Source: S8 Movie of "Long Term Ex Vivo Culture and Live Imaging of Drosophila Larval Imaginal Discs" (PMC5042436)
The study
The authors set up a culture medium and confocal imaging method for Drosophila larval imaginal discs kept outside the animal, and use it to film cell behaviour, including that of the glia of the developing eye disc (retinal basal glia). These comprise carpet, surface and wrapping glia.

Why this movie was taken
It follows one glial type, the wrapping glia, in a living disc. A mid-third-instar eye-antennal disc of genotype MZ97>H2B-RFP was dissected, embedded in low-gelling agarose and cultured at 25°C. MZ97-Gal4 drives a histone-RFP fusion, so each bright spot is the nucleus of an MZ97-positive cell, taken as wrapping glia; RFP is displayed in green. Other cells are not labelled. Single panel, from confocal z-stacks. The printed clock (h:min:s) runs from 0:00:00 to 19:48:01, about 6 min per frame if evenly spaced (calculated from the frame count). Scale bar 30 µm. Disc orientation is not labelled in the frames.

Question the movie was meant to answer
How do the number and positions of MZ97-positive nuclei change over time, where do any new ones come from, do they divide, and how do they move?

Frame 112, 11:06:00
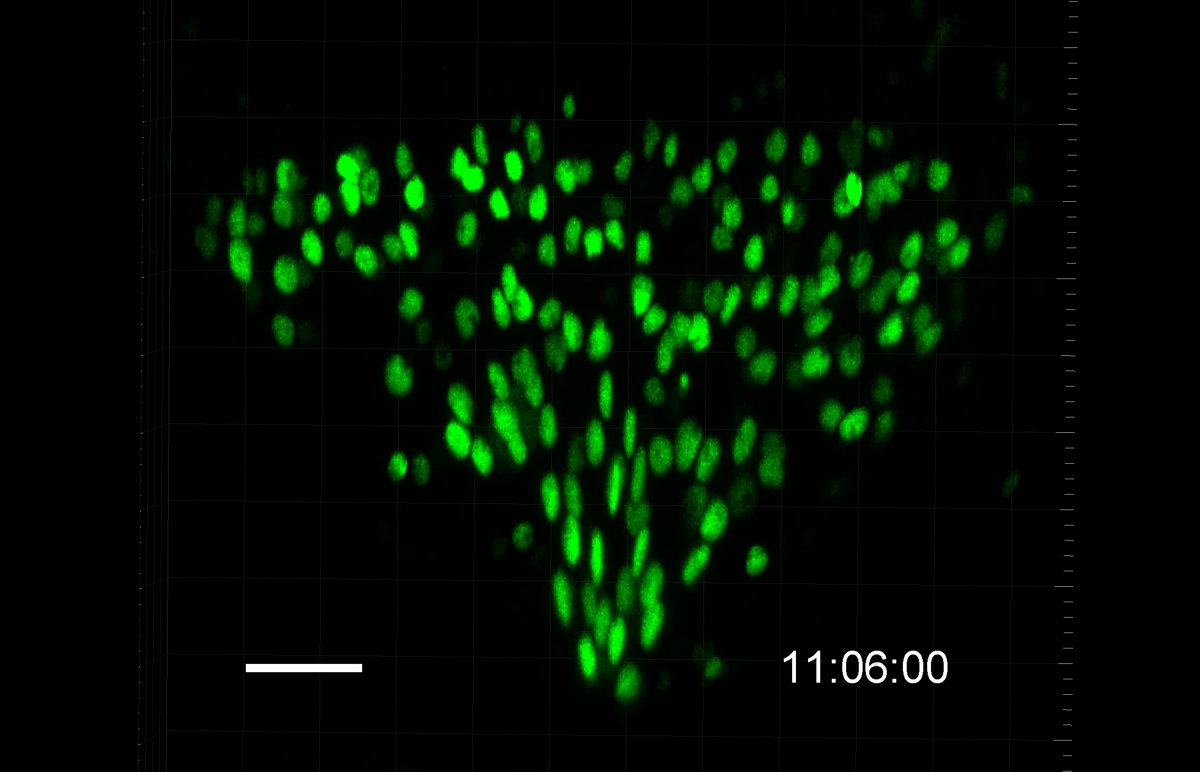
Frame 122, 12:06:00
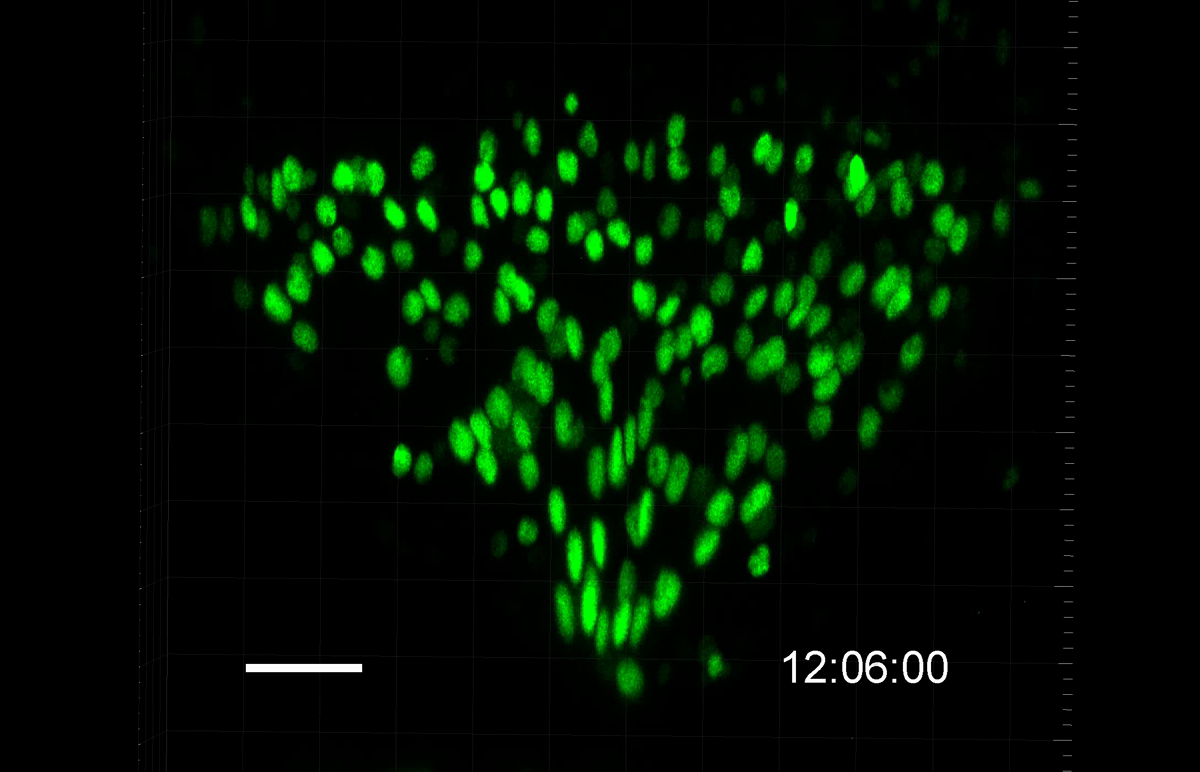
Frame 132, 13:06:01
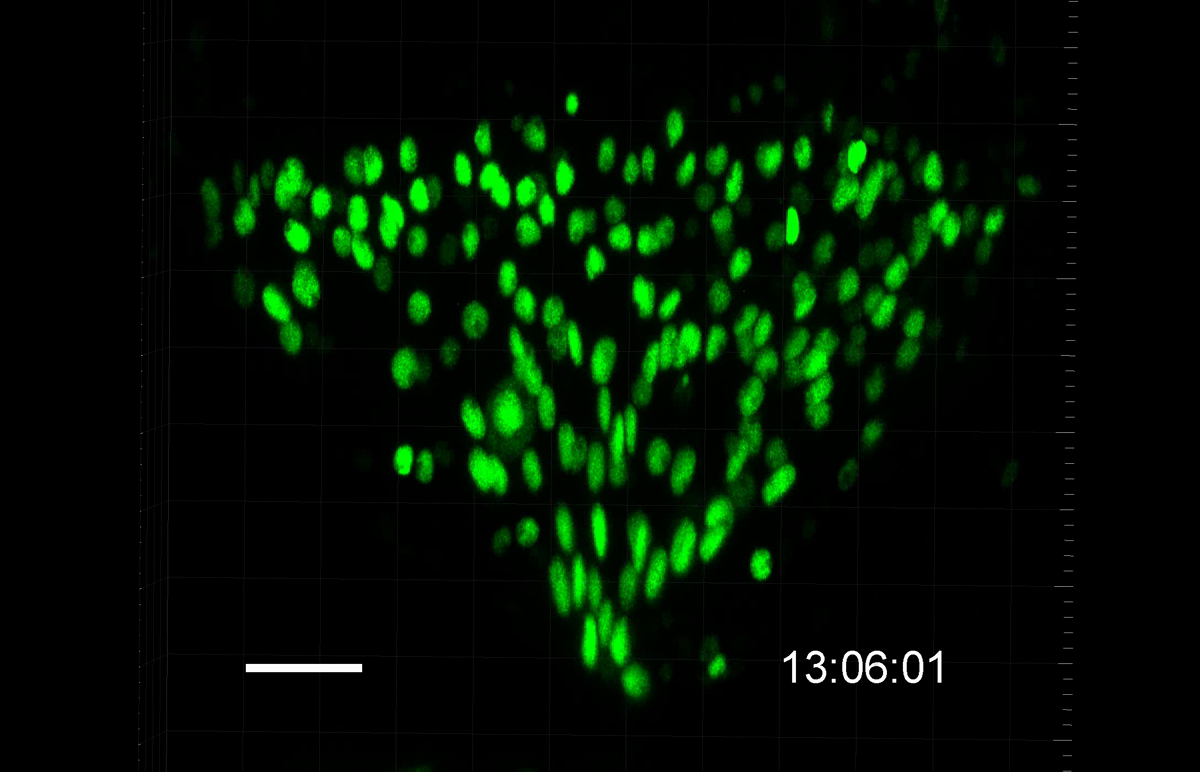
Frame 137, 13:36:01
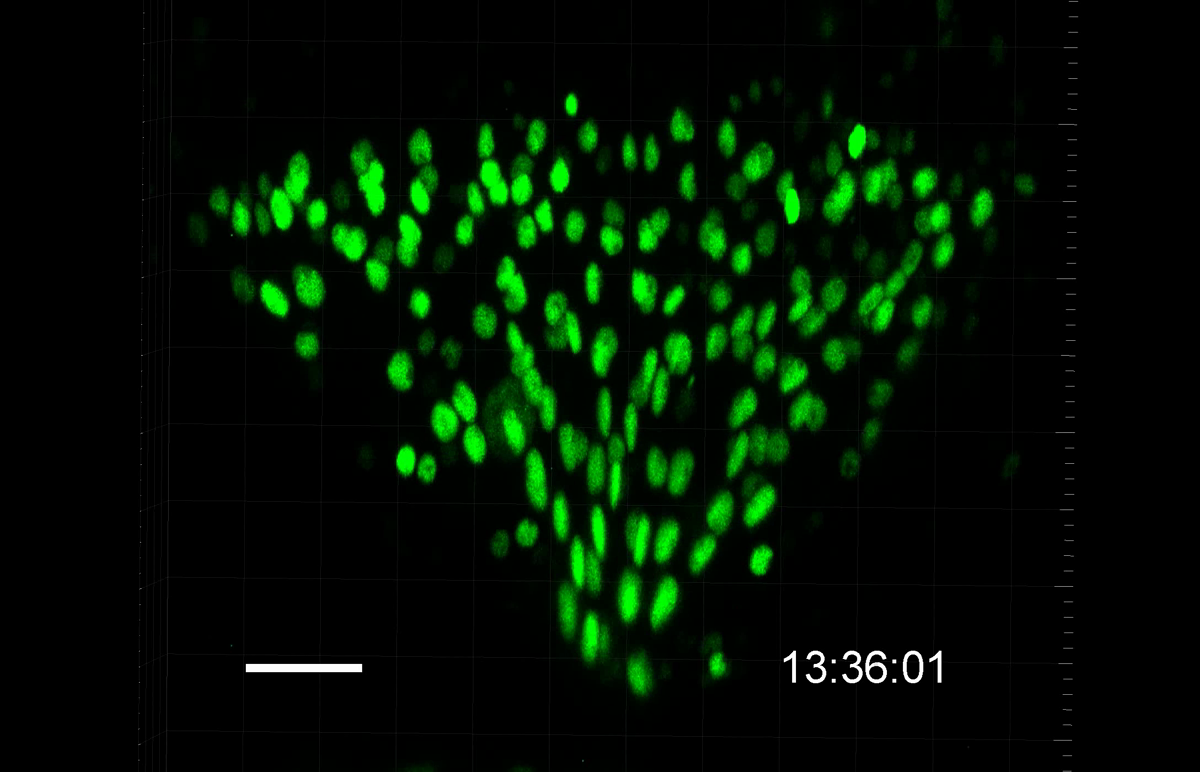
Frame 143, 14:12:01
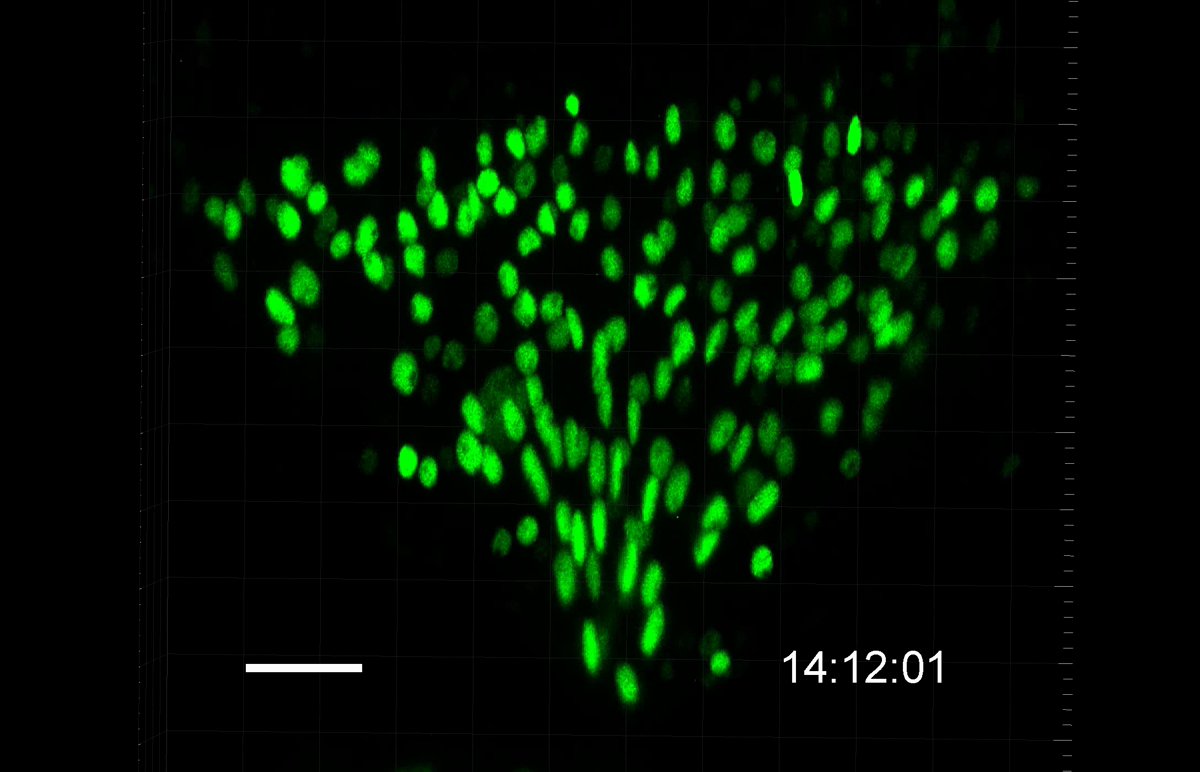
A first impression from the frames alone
A long-dim MZ97-positive cell probably divides, suggesting weak MZ97 activity can begin before the last glial division. Seen: a dim nucleus sits beside a similar dim neighbour for hours. Condensed specks appear in its place at 15:42, gather into a plate-like bar about 7 µm long at 15:54, and are followed by two small bodies 6-7 µm apart at 16:12. The measurable one carries about half the bar's signal and enlarges by 16:48. Known: wrapping glia are reported not to divide, whereas surface glia do. Inference: MZ97 is weakly on in a precursor that has not left the cell cycle, or a differentiating glia can rarely divide in culture. The cell stayed dim for hours while other nuclei brightened in place, which hints at a low-expression precursor state separate from the ramp-up state. Part of the sequence is hidden by a bright nucleus sliding over it, so fragmentation of a dying nucleus is not fully excluded.

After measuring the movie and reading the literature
A faintly labelled fly glia probably divides
In one film of a cultured fly eye disc, one faint nucleus, labelled by a genetic switch taken to mark glia that no longer divide, seems to line up its chromosomes and split in two, although the paper says no labelled nucleus divided.

What could not be tested comes first. There is no z-stack, no mitotic or subtype marker, and no second usable movie; my search for known divisions in S6 and S7 failed. The claim rests on 1 event in 1 movie.

Wrapping glia of the fly eye disc are held not to divide; their precursors, the surface glia, do. The source paper uses this movie as live support: MZ97-positive nuclei rise from 86 to 181, and no division was observed.

One dim nucleus looks like an exception. It becomes visible at about 10:06-10:30 and stays dim for over five hours beside a similar neighbour. At 15:42 condensed specks replace it. By 15:54 they form a bar about 8 µm long and 2 µm wide. From 16:00 there are two compact bodies 6-7 µm apart. Each holds 48-56% of the bar's signal.

Some measurements go the other way. The lower body grows from 11.3 to 14.2 µm2 by 16:30, but is 10.6 at 16:48, and its signal falls to about 30% of the bar. The first reader's lasting enlargement is therefore not confirmed. The bar carries more signal than the mother, and lies at about 60 rather than 90 degrees to the separation. A bright nucleus hides frames 155-157 and part of 161-162. A condensed body elsewhere in the movie also swells and dims for a time, so that feature does not separate division from death.

What does separate them is a bar followed by an equal pair. Neither condensed or dying body that I examined shows this. I put mitosis at 0.85 and death at 0.1, since death is raised in these cultures.

The cell's identity is untested. It may be a pre-wrapping glia still in cycle, or a surface glia with driver leak; the faint signal in a large, probably carpet, nucleus makes leak plausible. A low-expression precursor state is possible, not shown.

The nearest paper, from the same group, defines a double-positive pre-wrapping class and expects it to be post-mitotic. New here is one MZ97-labelled nucleus that appears to divide. Figure 6 marks nuclei only at 0 and 8 h, and the passages read give no brightness cut-off, so a dim nucleus may simply not have been counted. The event does not challenge the general rule for wrapping glia. It suggests that a faint MZ97 label alone need not mean that a cell has left the cycle. Staining for pH3 with Repo, Cut and MZ97, scoring dim nuclei separately and by layer, would decide.

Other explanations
(1) Apoptotic fragmentation, about 0.1. For: cell death rises in culture from 12 h; the lower body later shrinks and loses signal; and a condensed body at 89-134 in this movie also swells and dims for a time (11.8 to 23.3 µm2 at 116, then 10.6 at 134), so temporary enlargement is not unique to daughters. Against: the other dying nucleus gives a saturated lump with unequal fragments (192-199), the body at 89-134 has no equal partner, and neither forms a bar. (2) Pre-existing nuclei uncovered by the passing bright nucleus, about 0.04: at 159-160 only the clump or bar and the old neighbour lie in the gap. (3) Splice or compression artefact, under 0.01: frame differences are ordinary and neighbours unchanged. Then, given mitosis: (4) surface glia with driver leak, about 0.5. The large diffuse nucleus, probably carpet glia by size and place, also carries weak signal (inference). (5) Abnormal late division in culture with insulin, within the 0.15; glial division is reported to fall off after about 10 h, and this is at 15.7 h.

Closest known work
Nearest, opened: PMC7595039 (same group, 2020). Same driver and reporter; defines a C527+ MZ97+ pre-wrapping class, 'expected to be post-mitotic' because MZ97+; pH3 scored with Repo, not with MZ97; surface glia divide in both layers. What is left as new: one live, MZ97-driven-RFP-positive nucleus that appears to divide. It is a counter-example only if the cell is pre-wrapping, and unsurprising if it is a surface glia with driver leak. PMC5042436 (opened): same movie, reports no MZ97+ division. Silies 2007 known only through these papers. PMC12867482 and PMC6942347 seen as search hits, not opened.

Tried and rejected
First crop at the wrong site. Shape screens of the main movie recovered the known event. Hits viewed: a dying nucleus at 192-199, a condensed body at 89-134, a slim bright nucleus at 112-136 that does not split. No second division was found, but not every hit was viewed and crowded bright nuclei are poorly sampled, so I give no division rate. S6/S7 control failed. My first draft called the enlargement confirmed; the later values at 168-186 do not support that.

